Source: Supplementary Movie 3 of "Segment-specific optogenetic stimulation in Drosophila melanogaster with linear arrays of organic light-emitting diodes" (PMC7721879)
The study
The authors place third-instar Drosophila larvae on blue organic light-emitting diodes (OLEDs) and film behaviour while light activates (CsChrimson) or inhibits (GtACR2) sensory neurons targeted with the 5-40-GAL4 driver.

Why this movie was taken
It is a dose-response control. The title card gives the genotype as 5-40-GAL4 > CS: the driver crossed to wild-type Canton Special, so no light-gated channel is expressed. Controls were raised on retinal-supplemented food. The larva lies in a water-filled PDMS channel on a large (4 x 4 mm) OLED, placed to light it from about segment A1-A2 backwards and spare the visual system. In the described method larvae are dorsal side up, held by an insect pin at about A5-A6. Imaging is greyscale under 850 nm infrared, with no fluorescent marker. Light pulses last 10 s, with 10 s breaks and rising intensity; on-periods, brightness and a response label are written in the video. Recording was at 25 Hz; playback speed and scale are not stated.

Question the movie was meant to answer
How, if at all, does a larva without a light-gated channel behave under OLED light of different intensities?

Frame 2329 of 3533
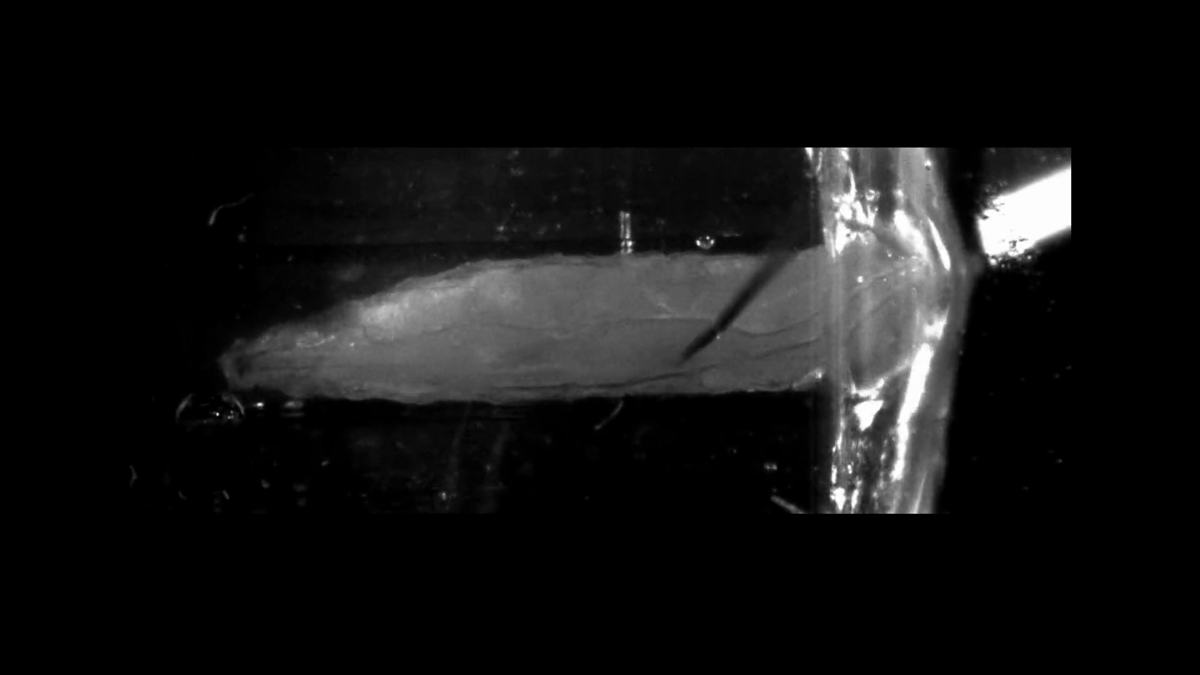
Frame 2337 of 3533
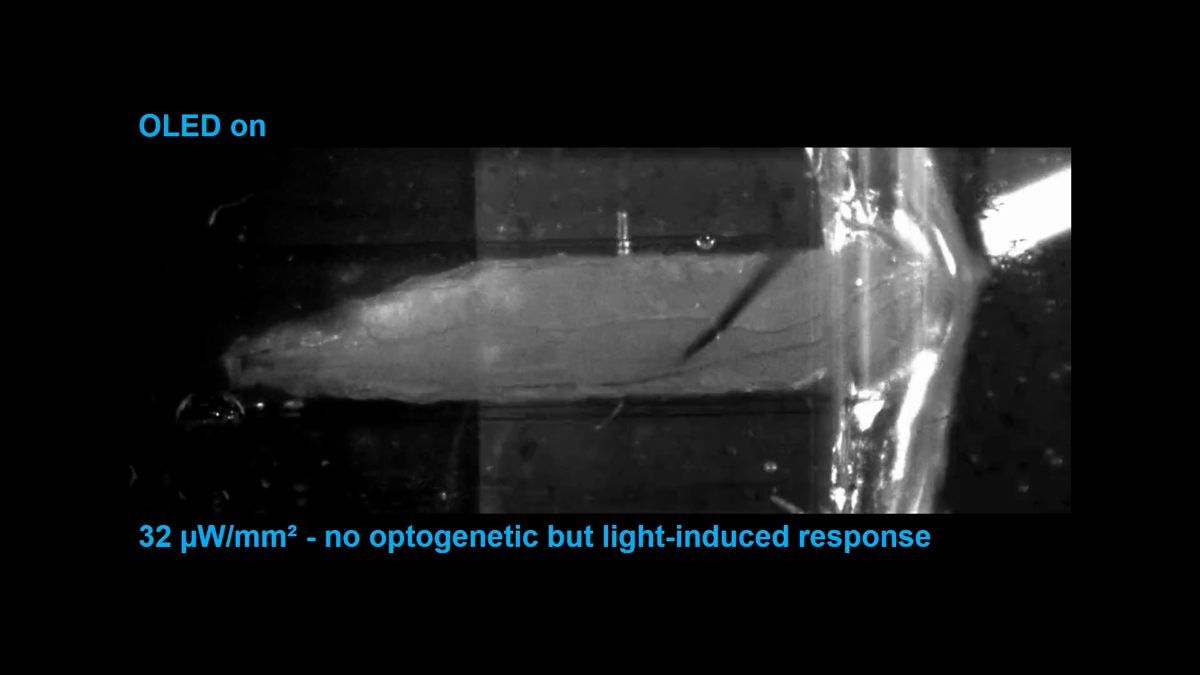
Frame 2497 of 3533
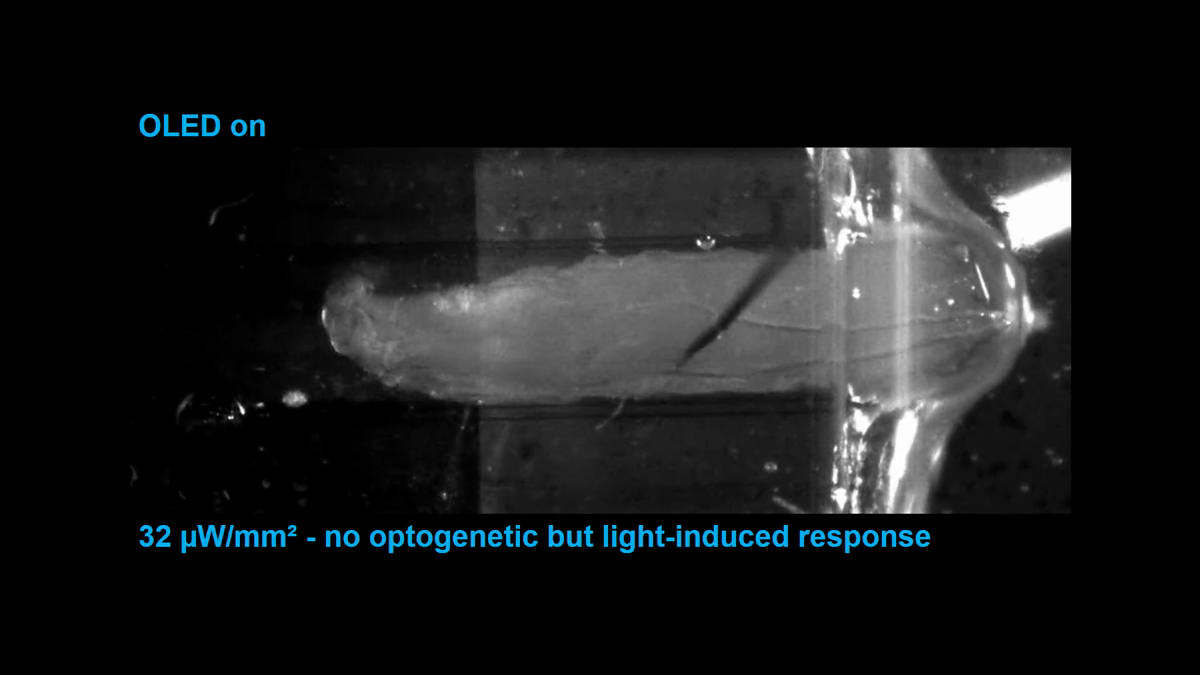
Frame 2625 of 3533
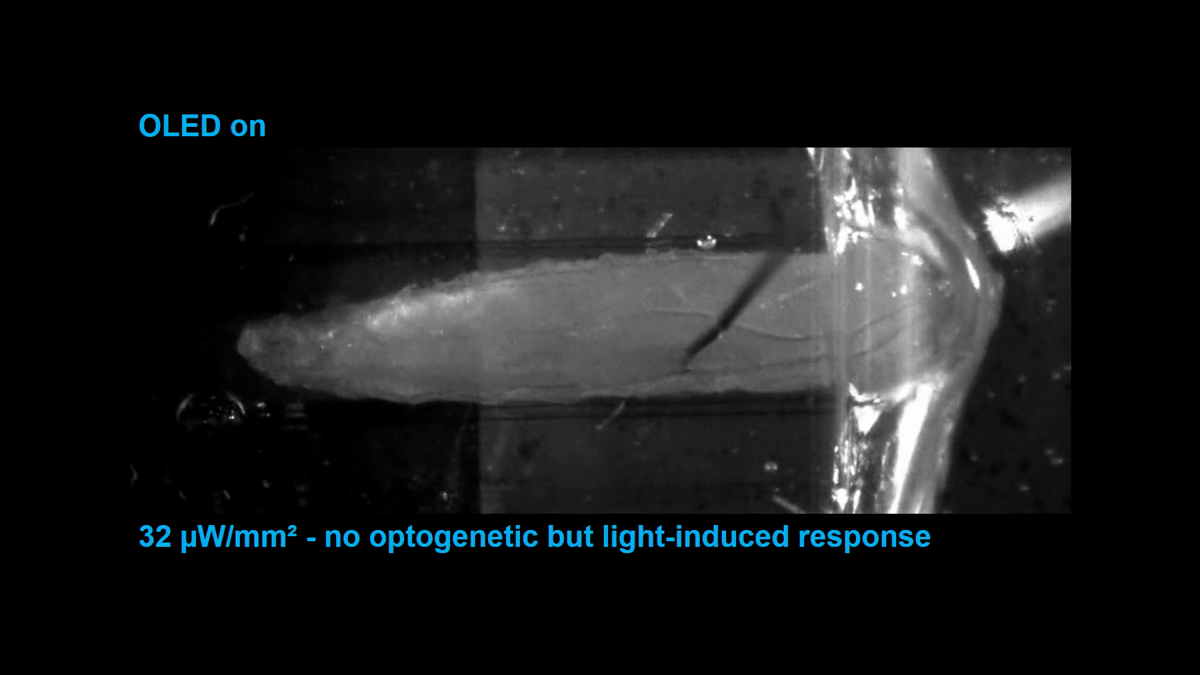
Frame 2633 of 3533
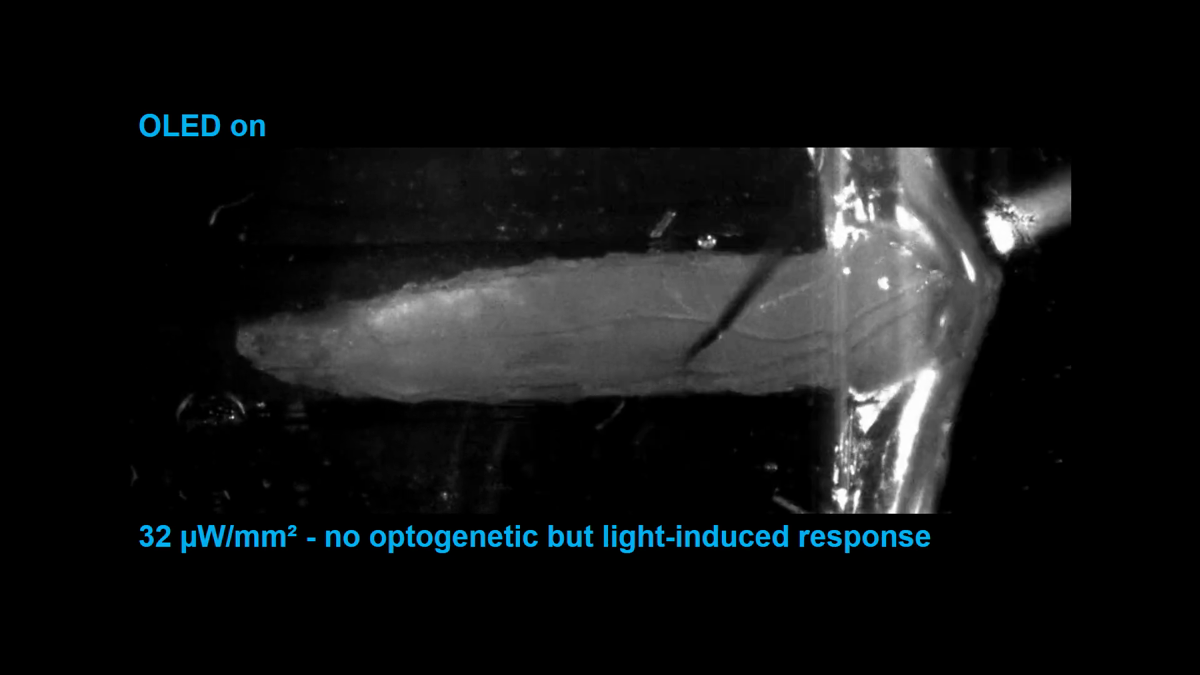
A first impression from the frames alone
Depth of tail withdrawal may fall reversibly in bright light although stroke rate does not recover. The tail was drawn in deeply before the 32 µW/mm² pulse (frame 2319), clearly less at the turning point as that light ended (frame 2633), and more deeply again in the dark (frame 2905). Tail strokes were brief and partial for much of the 61 µW/mm² pulse and deep again at the end (3481, 3529). Faster rhythm alone does not explain shallowness, because the late dark strokes are the fastest and still deep. This suggests two separable effects: lasting arousal setting rate, and a reversible reduction of posterior contraction in the very segments that are lit. Inference: native sensory input or light on the abdomen may weaken the posterior part of the wave.

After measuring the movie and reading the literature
Bright light briefly makes larval tail strokes shallower
In the one pinned fruit fly larva filmed without a light-gated channel, tail strokes became shallower in both of the two brightest blue pulses and deepened again over seconds in the dark while the rhythm stayed fast, but why this happens was not tested.

What cannot be settled comes first. Whether light acts on the lit tail segments, on class IV neurons or on the eyes needs segment-restricted bright light and blinded larvae. There is one larva, one rising series of pulses, and no second channel-free film. Strain along the body could not be measured: six of seven tracked patches failed.

What is seen is clear. On each forward wave the tail of this pinned larva is drawn towards the pin. From frame 1135 to 2317, nine of nine strokes ended at almost the same point (x 963-967.5), in darkness and at 9 and 15 µW/mm². At 32 µW/mm² three strokes ended at 973.5, 989.5 and 994; the first was still of normal amplitude. In the dark they ended at 982.5, 969.5 and 965. At 61 µW/mm² all seven were shallow. The tail then stayed extended for over 3 s, and strokes grew from very shallow to the deepest of the film. So two of two bright pulses show the fall and two of two show recovery. The lit background is not the cause.

Rate and depth do separate: the interval was 90 frames at the end of the 32 µW pulse and 90-96 in the dark while depth recovered. But depth is not an on/off readout of light. It builds over seconds, outlasts the light, and was low in the first dark strokes too.

For 32 µW, strokes became shorter in time before they became faster; speed then rose and depth returned. This describes the movement and does not prove a cause. Several measurements go against a simple kinematic or whole-body account: the first lit stroke was short yet full-sized, fast 61 µW strokes were still shallow, head excursion did not shrink with tail amplitude (rho -0.01, n = 13), and a patch behind the pin moved normally. The change thus appears confined near the tail end. That fits a local effect somewhat better than I first judged, but most of the abdomen was lit, so location does not identify a cause. At 61 µW, head bending and rotation are likely contributors.

The source paper reports faster waves and quick head and tail movements in bright light and plots wave timing for eight controls, never stroke depth. The nearest work separates stride frequency from stride length in free crawling (PMC10409504); tail contraction can also change at constant stride duration (PMC9958210). What remains new is small: a reversible dip in tail depth in one larva, of unknown cause.

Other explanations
1. Local weakening of contraction by light on the posterior segments (about 18%). For: the change is near the tail end; head excursion is unchanged. Against: the lit patch just behind the pin moves normally (although it lies by the pin, which restrains it, and may include its edge); about A1-A2 backwards is lit, so being lit does not pick out the tail; the shallowness lasts for seconds in the dark. Untested: segment-restricted bright light. Supplementary Fig. 5 gives local light to controls only at 15 µW, where depth here does not change either, and mostly shows no response.
2. Incomplete or broken waves with head bending and body rotation (about 22%; likely at 61 µW). For: bends and rotation at 3073-3241. Against at 32 µW: head straight at the shallow turning points; a similar bend goes with 963.5 (2317) and 982.5 (2719).
3. Spontaneous drift, or the tail meeting the water edge differently (about 9%). For: early dark drift from 1015 to 963; one animal; rising order; the margin measured is the tail with its meniscus. Against: nine stable strokes, then two falls and two recoveries.
4. Lit-background detection artefact (about 1%): excluded.
5. Heating: authors' worst case 3.4 °C. Slow build-up would fit warming; unlikely, not excluded.
Head extension correlates weakly with depth (rho 0.50, p = 0.085, n = 13), not significant.

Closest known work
Nearest opened: PMC10409504 (passages): crawling speed follows stride frequency more than stride length, and fast crawling mainly shortens the interwave phase. Same: rate and stride size are separable. Left as new: a fall and recovery of tail-stroke depth around bright light at a rate that stays high, in one larva.
PMC9958210 (opened, passages): tail contraction length grows over repeated strokes in a lubricated tube at unchanged stride duration. Same: tail depth independent of rate, like the early dark deepening here. Differs: friction, no light, not reversible by a stimulus.
PMC3748116 (opened, passages): after noxious heat wild-type larvae roll, then escape-crawl with higher stride frequency and speed, peaking about 4 s later. Same: delayed vigour. Differs: heat, no tail depth.
PMC2711092 (opened, passages): light increases pausing and head swinging and lowers linear speed; no stroke depth.
PMC3247229 (opened, passages): halorhodopsin inhibition of sensory neurons slows waves; needs a channel.
PMC7721879 (opened; source): faster waves and tail movements in controls; no depth.
PMC7605633 (abstract only): blue light to the head drives backward crawling through class IV neurons and Bolwig's organ.

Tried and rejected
Edge-threshold artefact: rejected. Repeated or spliced frames: only in the title card; other jumps are title end and light switching. Head-bend direction as cause at 32 µW: rejected. Whole-body reduction in stroke size: not supported by head excursion. Dense optical flow: failed, recovering far less than the visible 40-65 px tail movement; its small values near x 740 (-3, +1, +1 in 32 µW strokes against -5 to -7 before) disagree with the patch tracking and are not relied on. Patch tracking: 1 of 7 patches usable (median match 0.93); the other six matched at 0.30-0.60, so anterior against posterior strain remains unmeasured. Movies 1 and 2 as replicates: not usable.

